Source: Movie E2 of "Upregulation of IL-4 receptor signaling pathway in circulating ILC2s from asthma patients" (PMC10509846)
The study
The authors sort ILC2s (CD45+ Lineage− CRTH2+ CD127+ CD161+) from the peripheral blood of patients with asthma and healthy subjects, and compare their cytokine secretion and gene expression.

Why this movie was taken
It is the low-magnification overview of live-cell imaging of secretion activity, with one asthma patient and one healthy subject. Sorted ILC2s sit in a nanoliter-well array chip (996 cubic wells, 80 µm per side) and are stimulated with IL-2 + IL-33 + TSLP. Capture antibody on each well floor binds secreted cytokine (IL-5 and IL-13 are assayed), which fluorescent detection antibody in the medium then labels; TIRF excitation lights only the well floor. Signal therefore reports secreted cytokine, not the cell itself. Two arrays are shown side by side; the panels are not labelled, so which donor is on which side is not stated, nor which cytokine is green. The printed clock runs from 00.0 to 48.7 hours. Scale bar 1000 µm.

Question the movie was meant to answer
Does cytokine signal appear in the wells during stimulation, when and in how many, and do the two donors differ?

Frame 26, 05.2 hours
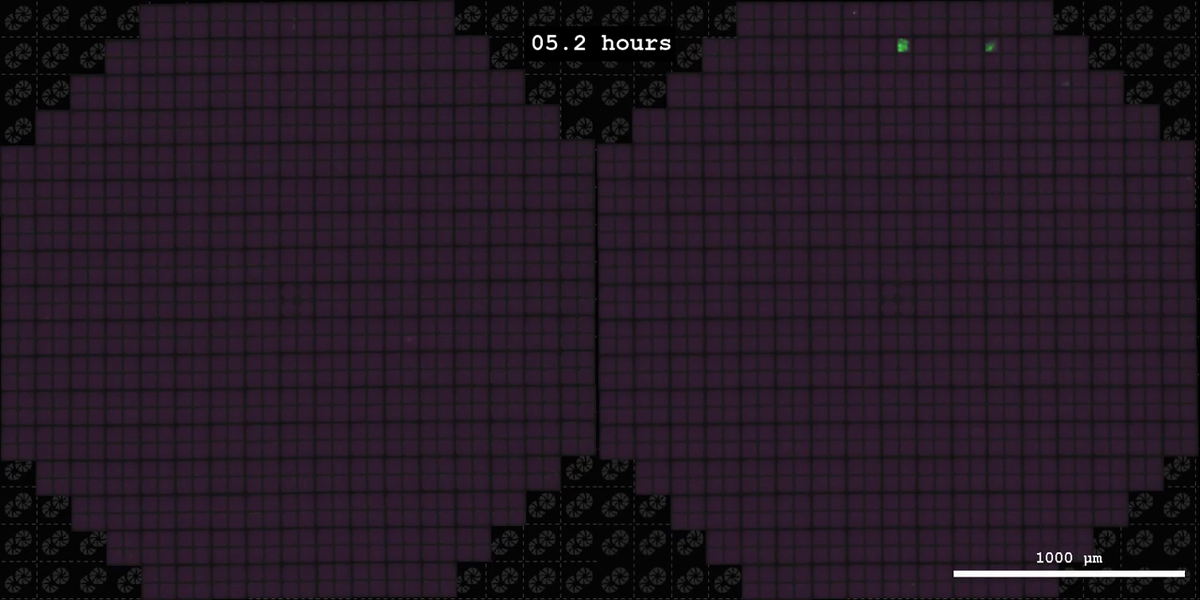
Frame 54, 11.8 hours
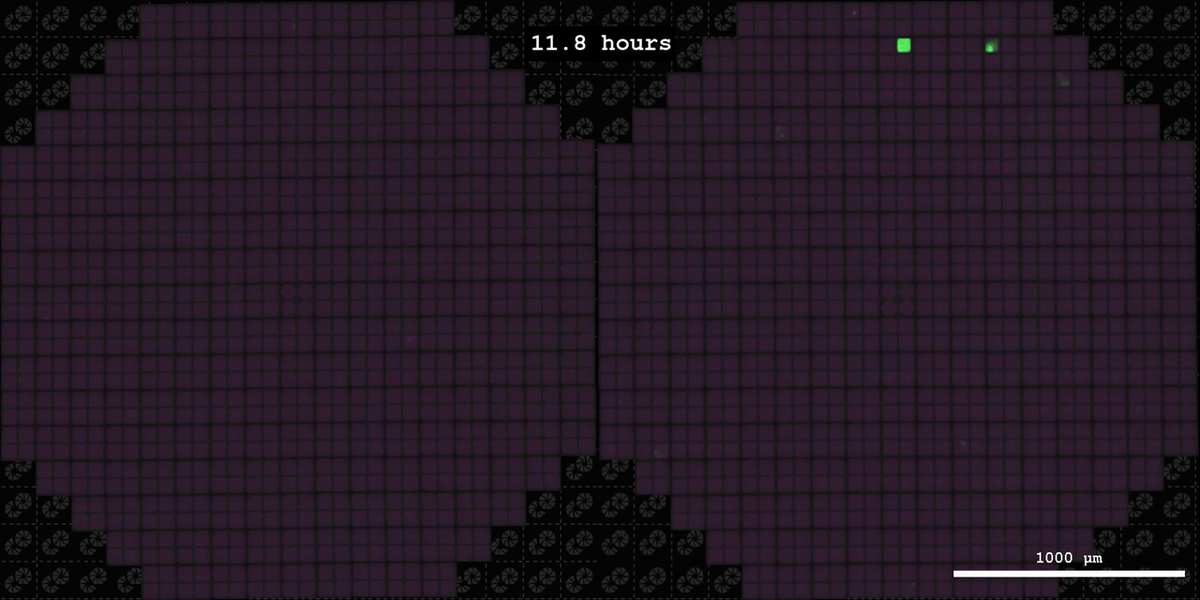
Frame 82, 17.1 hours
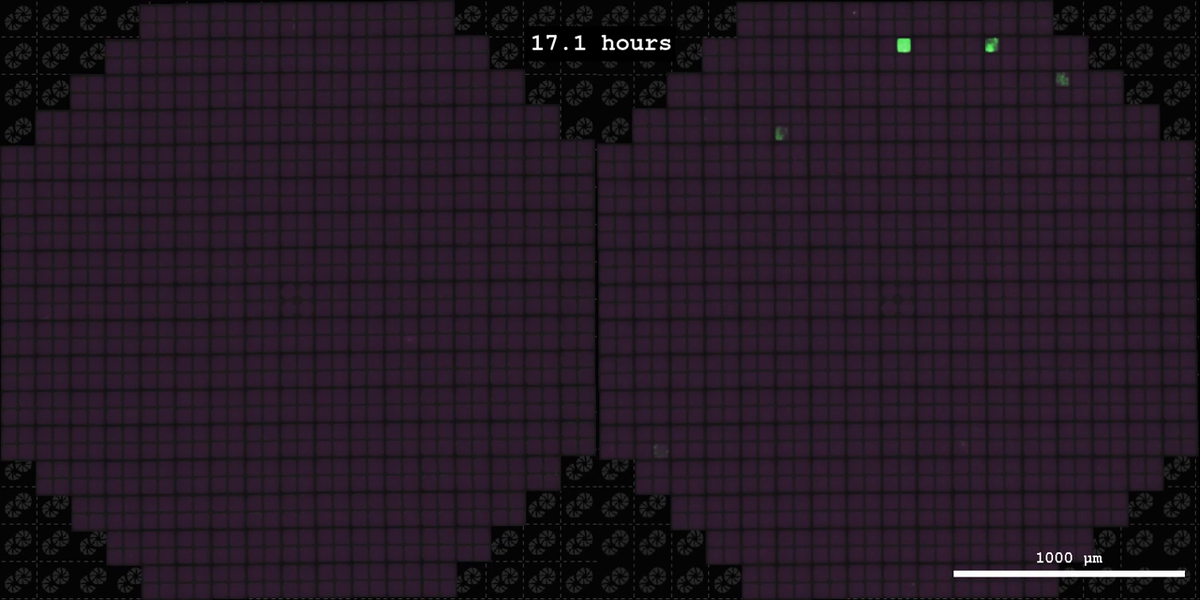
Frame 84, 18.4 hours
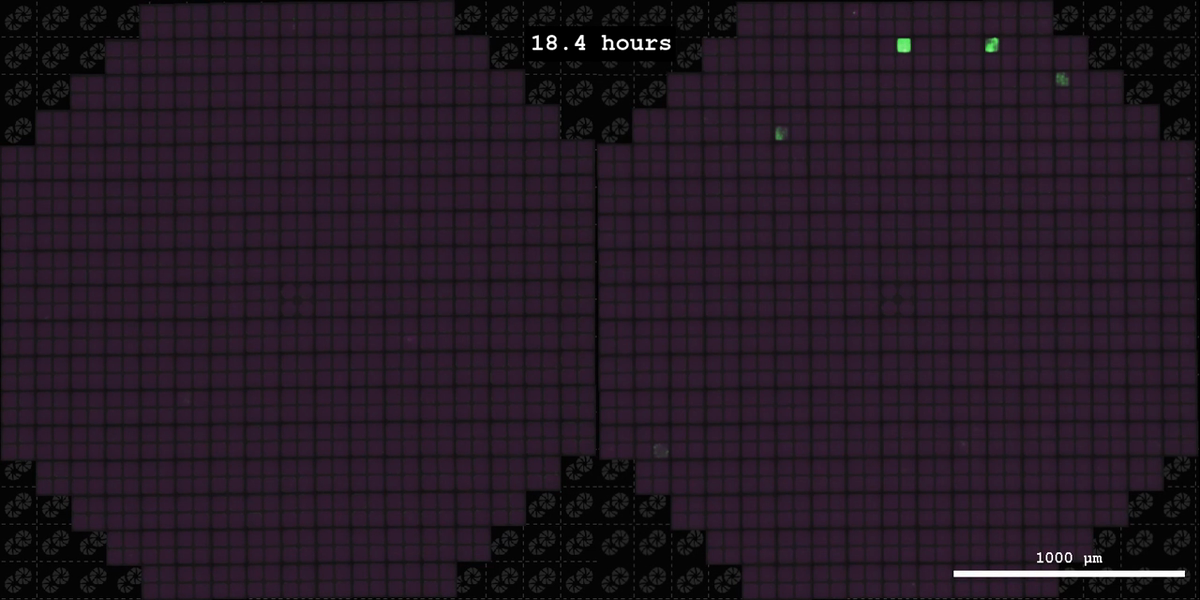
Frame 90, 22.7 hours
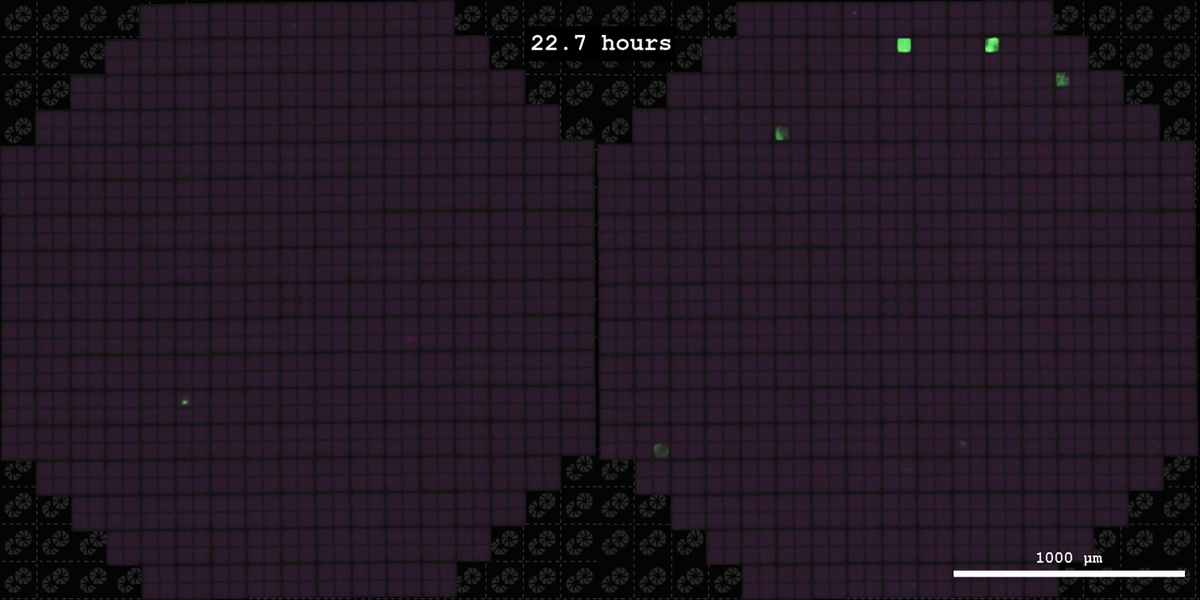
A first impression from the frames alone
Onset of secretion is spread over two days, with a second group appearing around 24 to 28 hours. Frames: two wells carry deposit by 2.6 h, two more climb from about 13 h, several appear together at 24 to 28 h, and single wells keep starting until after 42 h under one constant stimulus. Known: other ILC2 imaging reports widely spread latencies. Inference: the blood pool may mix pre-primed cells with cells that need long IL-33/TSLP/IL-2 input, or each cell may have a constant low chance of switching on. The onset curve could separate these, since random switching gives steady recruitment and discrete primed states give waves. Slow accumulation to the detection limit can also delay apparent onset.

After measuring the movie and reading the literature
Blood ILC2s switch on across two days
Under one constant stimulus, the IL-5 signal in 22 wells of one asthma patient's blood ILC2s starts anywhere from about 1 to more than 44 hours; this spread is real but already reported by the same authors, while a separate second group near 24 to 28 hours is borderline, depends on the detection threshold and follows a gap in imaging.

The movie asks when blood ILC2s answer a constant IL-2, IL-33 and TSLP stimulus. The first reader saw responses spread over two days, with a second group at 24 to 28 hours. The spread is real; the second group is not established.

What cannot be tested comes first: there is no repeat chip, no count of silent occupied wells and no marker of cell state. Whether waves repeat, and why cells wait, therefore stays open.

I measured each well's green deposit, IL-5 by Fig 3A, against 600 empty positions. In the right array, the asthma patient in Fig 3B, 22 wells turned positive at times from 1.3 h to beyond 44 h; the healthy array had three. Late wells are not just slow: in all 17 that started after 20 h (two of them healthy), the rise is more than five times steeper than any ramp that could have been hidden, and more than ten times in 15. Two faint wells are near the lower end. Movie E1 is one of these wells, R3, at high magnification; there the overview lags by one imaging step.

The second group is borderline. No pictures exist from 18.4 to 22.7 h. At the lowest threshold, onsets fall 7, 5, 5, 5 per quarter, five of 22 lie at 23 to 28 h (p=0.08), and a constant rate fits as well as three waves. At higher thresholds the evidence leans the other way: six of 22 (p=0.02) and six of 19 (p=0.011), with a quiet interval of about 13.5 h before (p=0.02 and 0.055). At the highest threshold this vanishes (p=0.32). The window came from the same movie, and a scan allowing any five-hour window is never significant. A modest wave would often be missed with so few cells. I put a real wave at about one in four.

Steady recruitment would fit random switching, but also a continuum of priming. One well, R16, deposited IL-5 near 10 h, paused about 15 h and restarted elsewhere; one case is only a hint.

The paper already says that producing wells increase over time, and its patient IL-5 curve rises almost linearly in 12 h steps. The other figures carry no timing data. The nearest paper, PMC10482971, states that human blood ILC2s have a wide range of latency within 60 h 'as previously reported', citing this study. The spread is thus known, for this very experiment. What is left is an unproven group needing more cells, unbroken imaging and several donors. Real, ordinary, low interest.

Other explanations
1. Discrete primed pools giving waves: for, quiet interval of about 12-13.6 h and 5-6 onsets at 23-28 h, p 0.01-0.08 at three of four thresholds; against, window chosen from the same data, scan never significant, lost at threshold 12, imaging hole inside the quiet interval, constant rate has the lowest AIC, no step in Fig 3C (12 h bins, so a weak test). A wave of some kind: about 25%; that it reflects discrete primed states: about 10%.
2. All cells start early and cross a limit late: against, 17 of 17 late wells and a lag of about one imaging step in E1. About 3% for the population; open for R9, R22.
3. Imaging or compression: background falls about 4% at frame 90 and could hide faint starts, making a group after the hole look sharper; it cannot create the later individual rises. About 5% for the spread, perhaps 20% as a contributor to the group.
4. Spill-over, or division adding secretors: R6 and R8 start beside positive wells, so 2 of 22 onsets are not secure; E1's cell divides at 43.6-44.9 h inside its own well. About 5%, minor.

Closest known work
PMC10482971 (opened): human blood ILC2s that began IL-13 secretion (2-4%) 'exhibited a wide range of latency within 60 h', 'as previously reported', citing the present source paper (ref 33). Mouse ILC2s show varied latencies over several hours with an onset histogram. Same: cell type, assay, stimulus kinds, spread onset. Differs: IL-13 not IL-5, lower doses, 15 min scans; passages read mention no waves; its supplementary figures were not seen. PMC10509846 (source, opened): cumulative curves of this experiment. PMC11254380 (passages opened): blood mononuclear cells secrete two cytokines together or in sequence over 4 h; related dynamics only. PMC3728019 (search abstract only): stochastic cytokine expression in T helper cells. Left as new: only an unproven second group and one pausing well.

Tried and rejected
Slow accumulation as the cause of late onset (rejected). My earlier statement that late wells all rise at least 30-fold faster than a hidden ramp: narrowed to 10 of 17 at 30-fold, 15 at 10-fold, 17 at 5-fold once the background dip is allowed for. My earlier statement that no test reaches significance: withdrawn, since it held only at the lowest threshold. Keyframe compression as the cause of the group (rejected). KS test for waves: no power for two of three scenarios, not used. E1 as a replicate (it is R3). R5 restart: early dot may be debris. Healthy against patient timing: 3 healthy wells, not tested. IL-13 onset in the overview not measured.

